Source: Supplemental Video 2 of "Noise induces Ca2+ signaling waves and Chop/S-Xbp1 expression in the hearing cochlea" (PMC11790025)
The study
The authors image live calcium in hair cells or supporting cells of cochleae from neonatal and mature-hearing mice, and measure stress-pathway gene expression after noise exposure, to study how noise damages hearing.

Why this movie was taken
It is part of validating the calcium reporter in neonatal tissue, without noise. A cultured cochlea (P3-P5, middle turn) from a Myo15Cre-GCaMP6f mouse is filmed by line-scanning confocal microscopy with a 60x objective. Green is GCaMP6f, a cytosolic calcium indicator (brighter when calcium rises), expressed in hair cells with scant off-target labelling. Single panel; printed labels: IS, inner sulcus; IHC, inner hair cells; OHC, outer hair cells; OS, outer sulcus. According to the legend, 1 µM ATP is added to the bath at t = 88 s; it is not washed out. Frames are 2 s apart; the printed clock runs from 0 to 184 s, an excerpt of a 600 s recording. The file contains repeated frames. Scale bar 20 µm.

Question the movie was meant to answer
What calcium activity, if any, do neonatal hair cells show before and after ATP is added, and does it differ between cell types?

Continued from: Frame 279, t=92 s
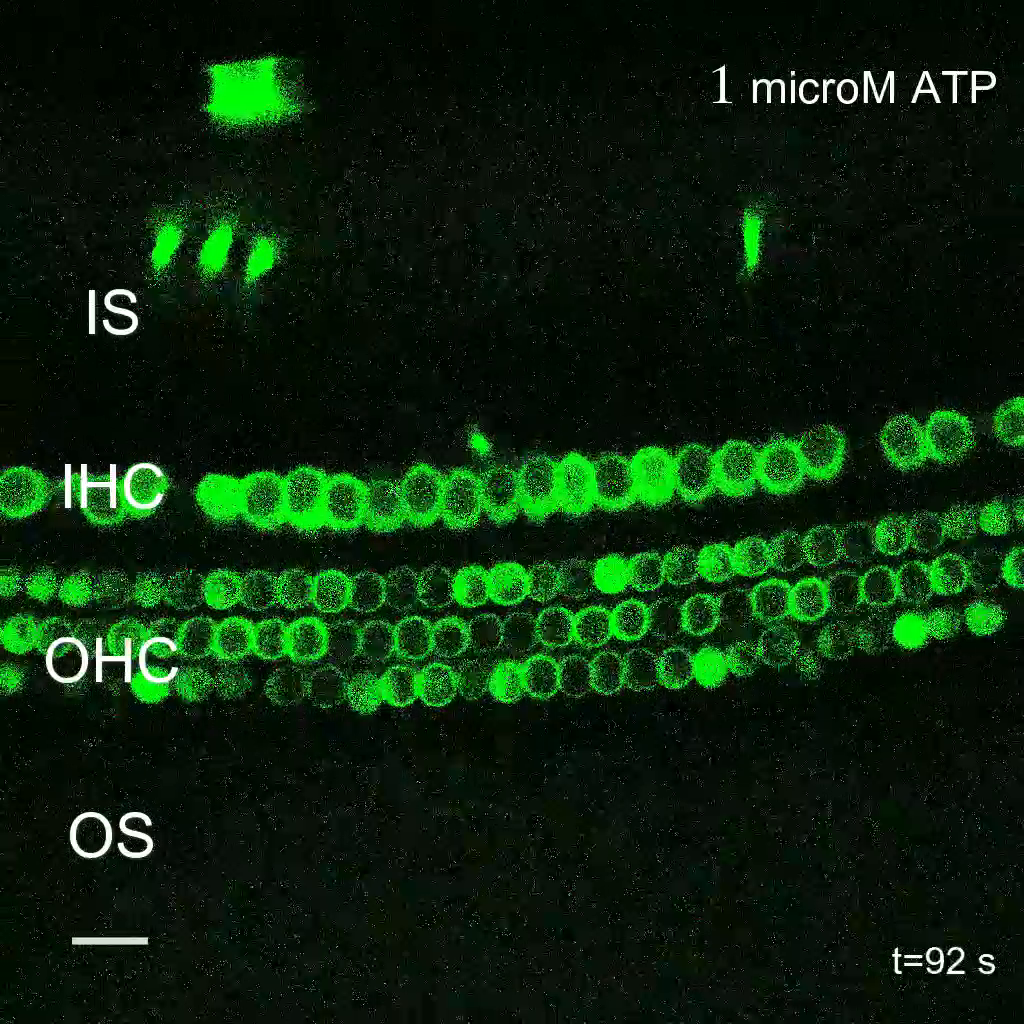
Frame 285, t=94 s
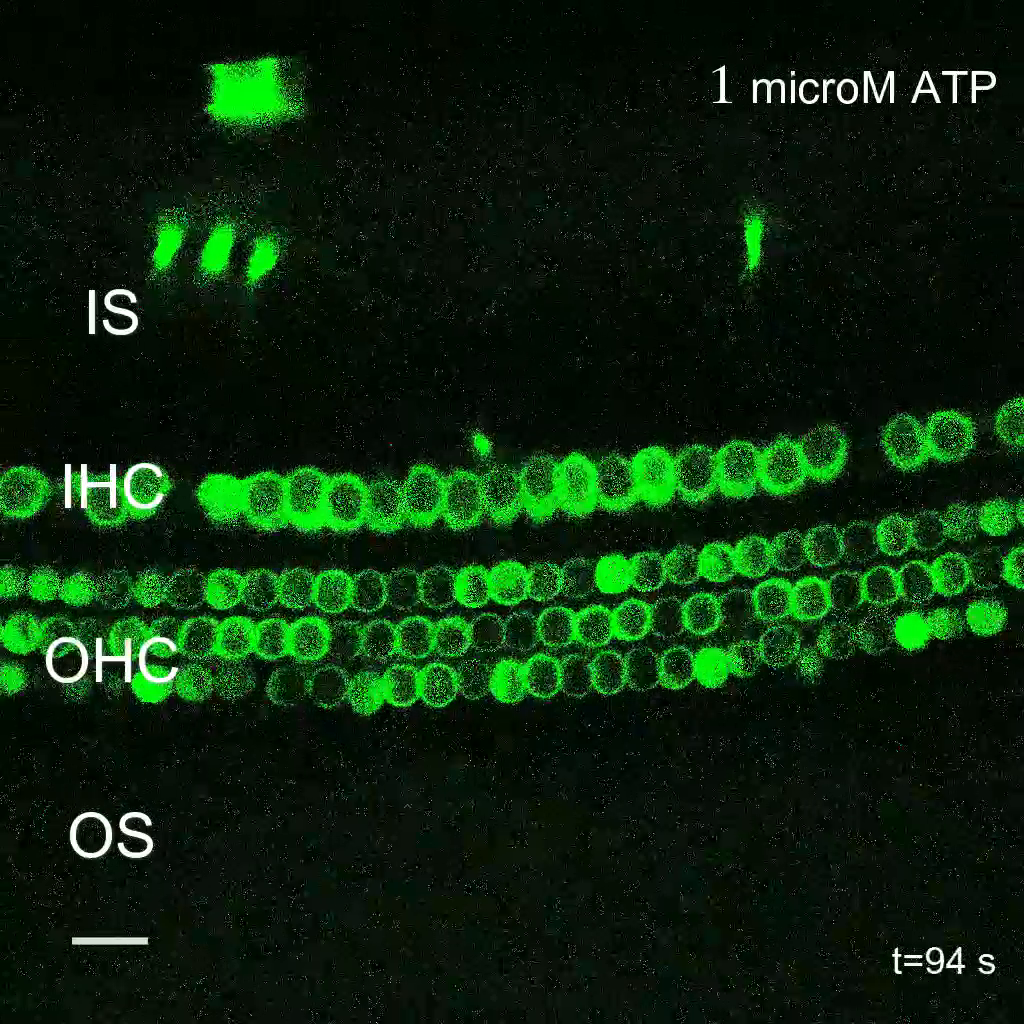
OHC calcium is now near a plateau, while IHC calcium has begun to ease. Between 92 and 94 s the OHC rows nearest the IHCs and farthest from them keep the brightness they had, and only the middle row still climbs clearly. The same dim OHCs still sit between bright ones, so the patchwork now looks more like a lasting difference between cells than a delay in ATP reaching them, although a few more seconds are needed to be sure.

IHC calcium stays high along the row but continues the slight fall seen at 92 s: the typical cell has lost almost a tenth of its rise since 90 s, and a few have lost more. With ATP still in the bath, pumps are probably starting to gain on entry through ATP-gated and voltage-gated channels, as receptors desensitise or firing eases. The loss is small, saturated signals could hide part of it, and the whole tissue is drifting slightly.

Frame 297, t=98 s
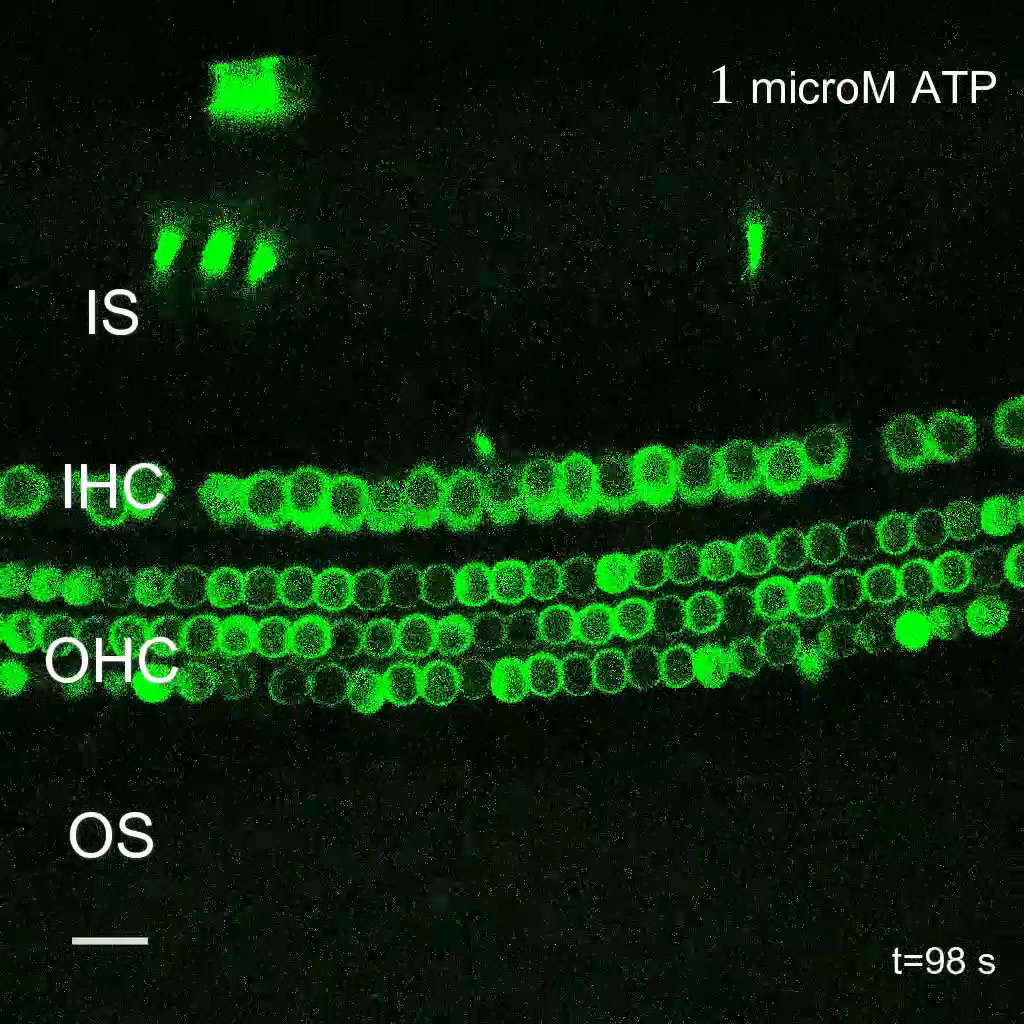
The IHC response is clearly easing while the OHC response holds, 10 s after ATP addition with ATP still in the bath. The typical IHC has lost about a quarter of its rise. The IHC at the left end of the unbroken stretch falls faster: it loses its solid, saturated fill by 96 s and is grainier at 98 s, having lost more than a third. Most rims remain bright. Receptor desensitisation, Cav1.3 inactivation or pumps overtaking calcium entry could explain this.

OHCs show no common decline. The middle row is still climbing, the outermost row holds, and the row nearest the IHCs slips slightly from its peak. The rows therefore peak at different times, perhaps because ATP reaches them unevenly or because their cells differ in excitability or depth of section.

A tissue shift of about 1 µm accompanies these seconds, so small changes in single profiles could reflect section. Many of the same OHCs are still dim beside bright ones, which supports a lasting difference in response, reporter level or section depth over simple ATP delay. The inner sulcus cells stay bright.

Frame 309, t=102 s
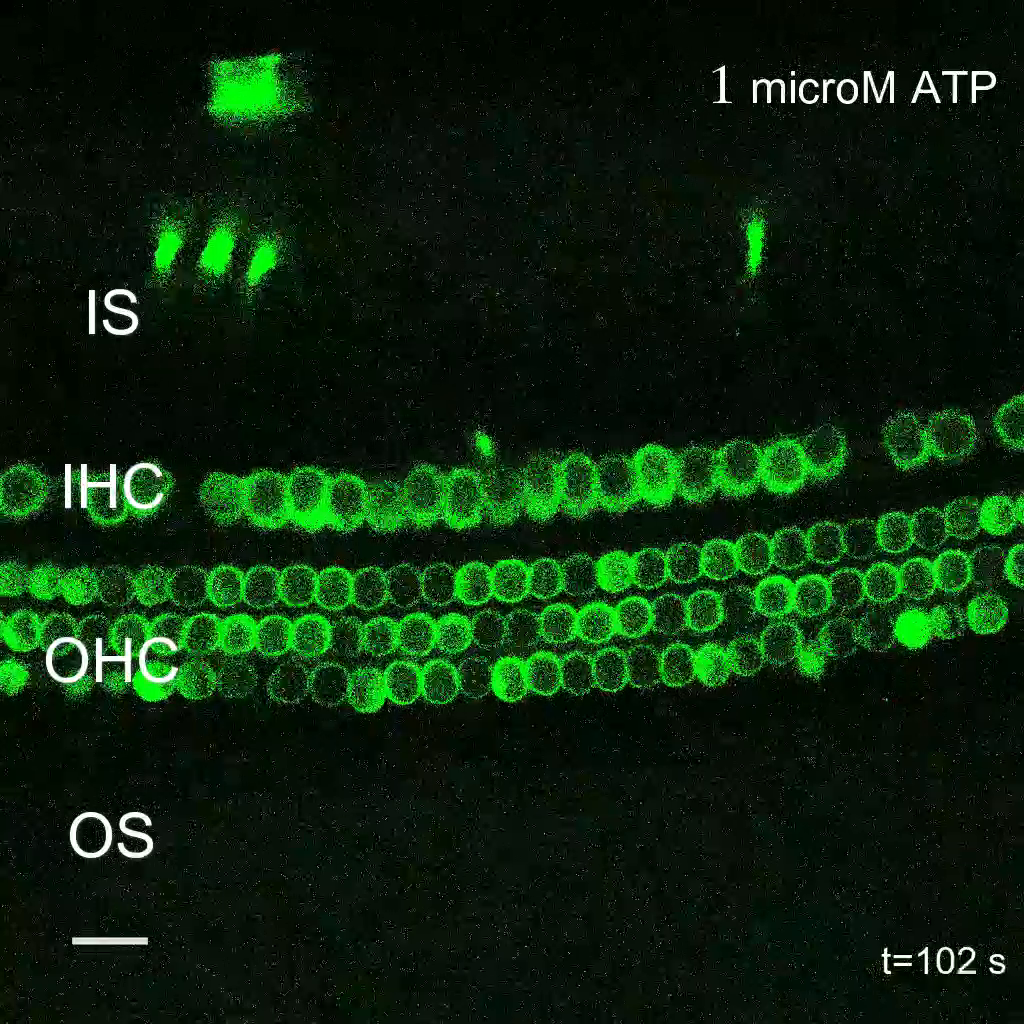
The IHCs' calcium keeps easing while ATP remains in the bath. By 102 s the typical IHC has lost over a third of its rise, and the one at the left end of the unbroken stretch about two-thirds. Most still look well above their pre-ATP level. Pumps are probably outpacing calcium entry as P2X receptors desensitise or Cav1.3 channels partly inactivate; fading store release would look similar.

The dimming is uneven. Two IHCs stand out again: the right-hand member of the persistently bright pair and the recurrently active cell between the pair. The first sits near its pre-ATP level, so it stands out mainly because its neighbours are falling. The second had been dim for most of the pre-ATP period, so its brightness is a genuine response that is lasting longer than in most cells.

Most OHCs keep bright rims, and the same dim cells remain between them. The middle row has just stopped rising, while the row nearest the IHCs has lost some of its gain. A small focus change may contribute, but the loss is clearest in IHCs.

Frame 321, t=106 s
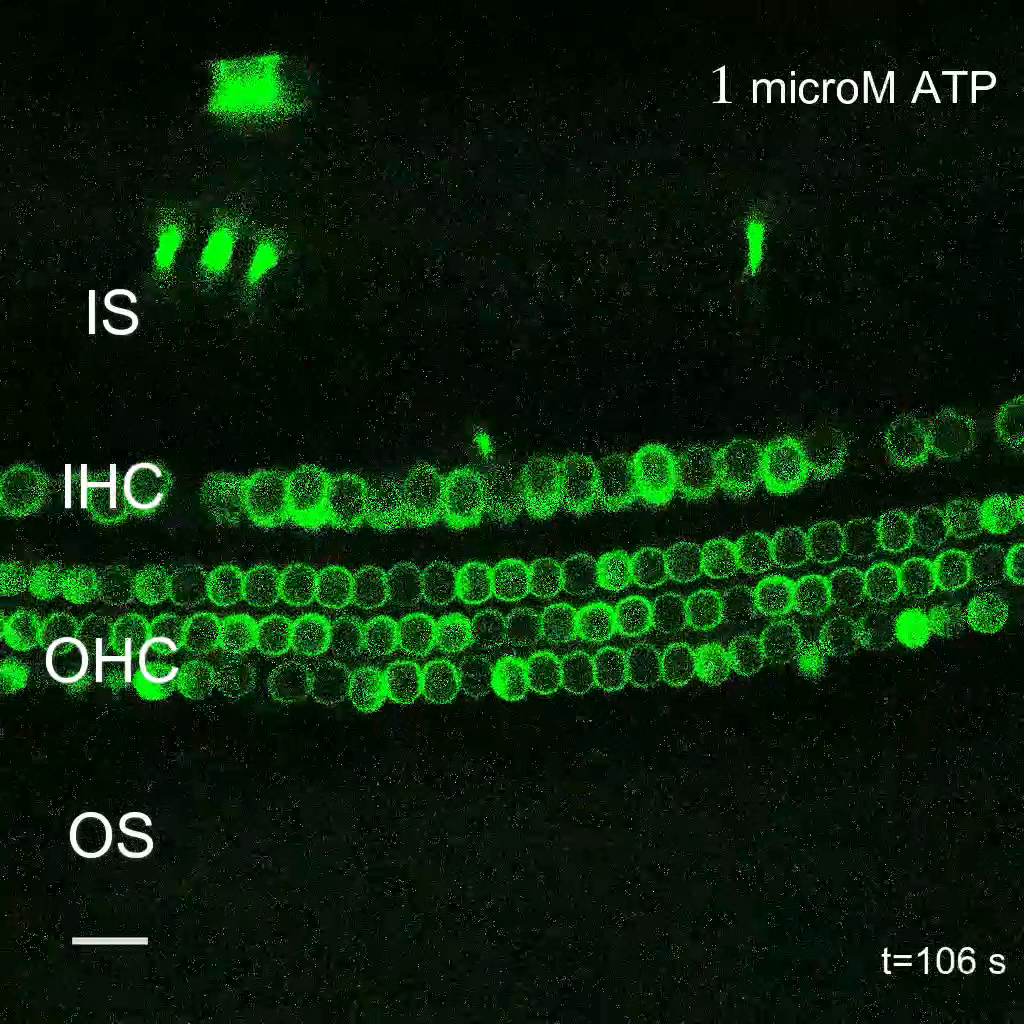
Calcium is falling in both hair cell types about 18 s after ATP addition. The typical IHC has now lost about half of its rise, and many rims are thinner, with grainier cytoplasm facing the OHCs. With ATP not washed out, this looks like adaptation: pumps probably remove calcium faster than it enters as P2X receptors desensitise or Cav1.3 channels partly inactivate, though fading store release or ATP breakdown by tissue ectonucleotidases could contribute.

The IHCs do not fall equally. The recurrently active cell and the right-hand persistently bright cell stay intense while the cells between them dim. The left-hand bright cell holds, and so does the third IHC from the left end, with its wedge of cytoplasm. This uneven loss argues against bleaching or a uniform focus change.

OHCs have begun to ease too. The typical responding OHC has lost almost a third of its rise, with the row nearest the IHCs falling first, while their outlines stay ring-like, which argues against a large focus change. Inner sulcus cells remain bright, although saturation could hide a small fall.

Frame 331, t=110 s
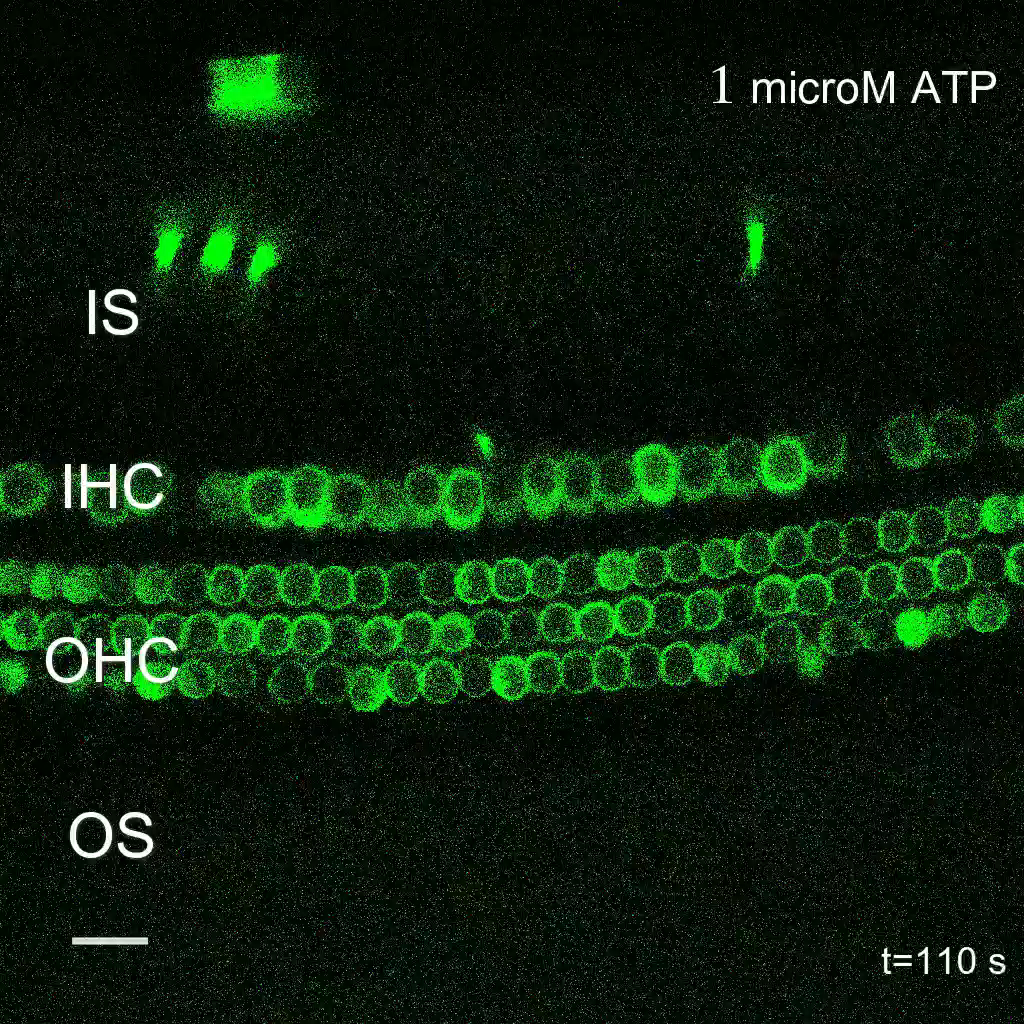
Adaptation to ATP still in the bath is now under way in both hair cell types. Within these 4 s the typical IHC drops from about half to about a third of its rise. Most cells weaken, including several between the brighter ones. The persistently bright pair, the recurrently active cell between them and the wedge-bearing IHC near the left end change little. Each cell probably reaches its own balance between pump-driven removal and the remaining calcium entry, depending on how far its P2X receptors desensitise and how strongly Cav1.3 channels still fire.

OHC calcium falls as well: about 22 s after ATP, the typical responding OHC keeps somewhat under half of its rise. All three rows decline, and their rims thin without losing their ring shape, so the fall is unlikely to be a focus change alone. The grain of the image changes at 110 s, so the appearance of single cells at that moment is less reliable. OHCs that responded weakly still sit dimly among brighter ones, and the inner sulcus cells stay bright.

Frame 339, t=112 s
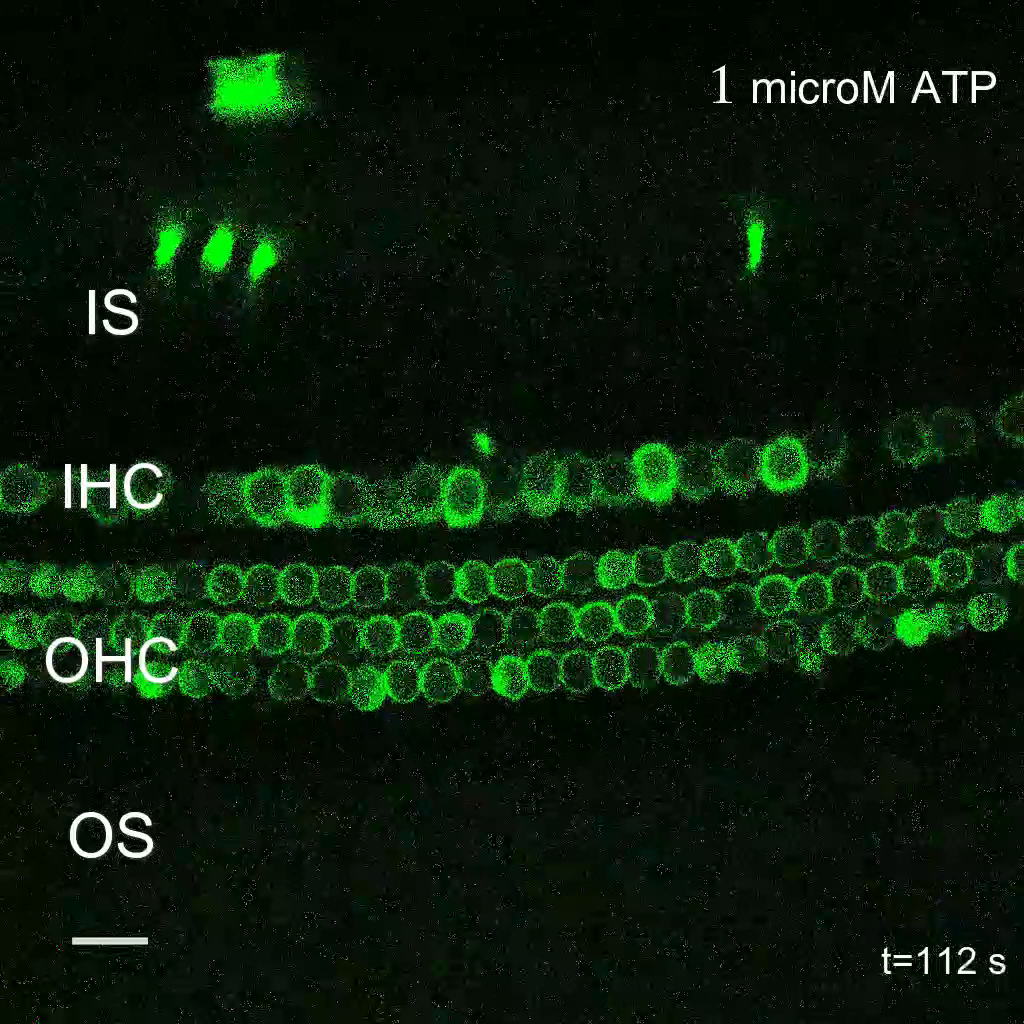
The IHCs split further into two groups, as calcium falls in the weaker cells while a few stay high, 24 s after ATP addition. The cells on either side of the left-hand bright IHC, those between the recurrently active cell and the right-hand bright IHC, and those at the right end of the row weaken. The persistently bright pair, the recurrently active cell and the wedge-bearing IHC near the left end barely change. Removal by pumps probably now exceeds entry in most IHCs as P2X receptors desensitise or Cav1.3 firing eases, while the bright cells may still be firing, be calcium-loaded or sit near saturation, which would hide a fall.

OHC calcium keeps falling alongside. The typical responding OHC and the typical IHC now both retain a little over a third of their rise, so the two cell types are adapting on similar schedules even though OHCs peaked later. OHC rims remain easy to see partly because they are visible at rest. A change in image encoding at 110 s adds a little to the apparent loss, but the trend runs across it.

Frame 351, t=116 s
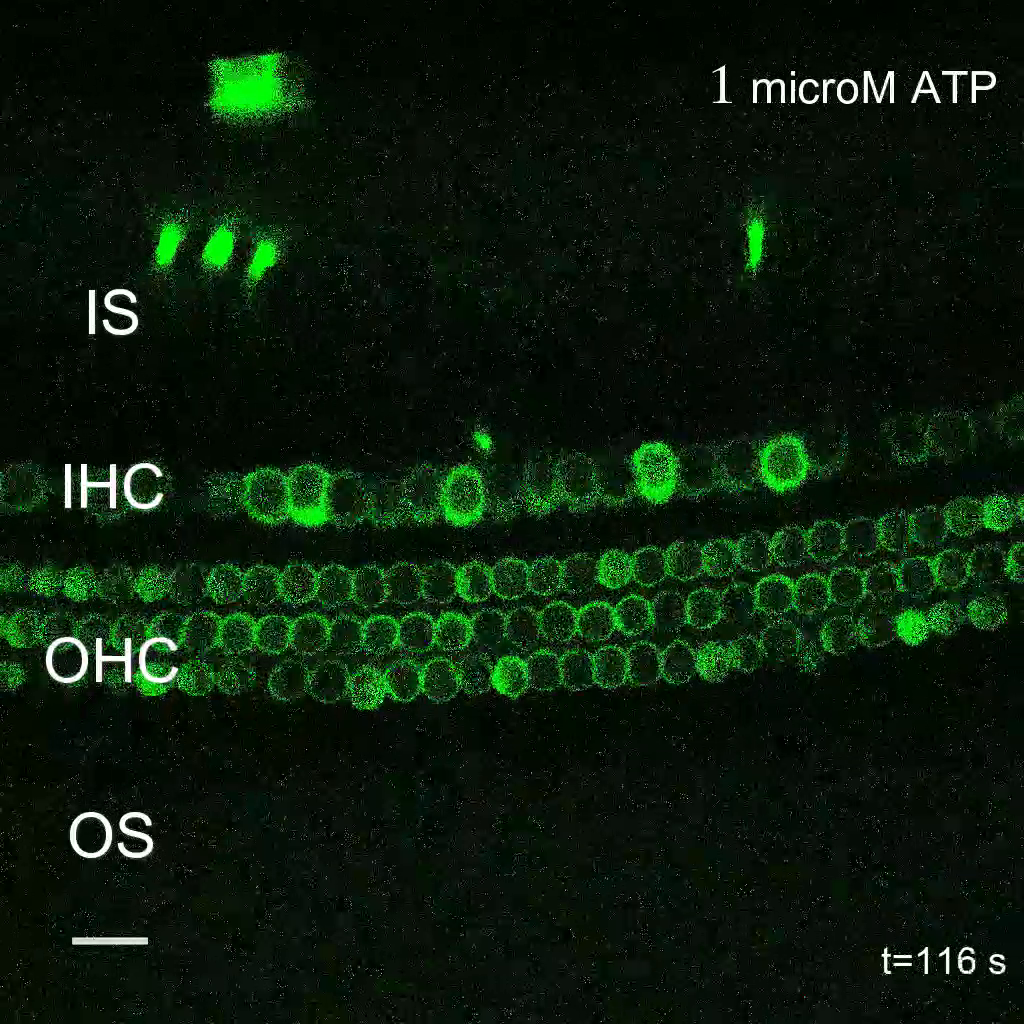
The fall in calcium continues in both hair cell types, now 28 s after ATP addition. The weaker IHCs are moving toward their dim resting state: those between the left-hand bright IHC and the recurrently active cell lose most of their rim, and the right-end IHCs become barely visible. The persistently bright pair, the recurrently active cell and the wedge-bearing IHC hold. The IHC on the left side of the wedge-bearing cell is still raised but weakens a little. With ATP not washed out, most IHCs have probably lost much of their drive through P2X desensitisation, reduced Cav1.3 firing or ATP breakdown, letting pumps lower calcium.

OHCs decline too: rims thin in all three rows, and some filled outermost profiles become grainier. The typical responding OHC retains about a quarter of its rise and the typical IHC about a sixth, so OHCs trail only slightly, in keeping with their later peak. The cells keep their positions and ring shape, so movement is unlikely to explain it. The inner sulcus cells stay bright.

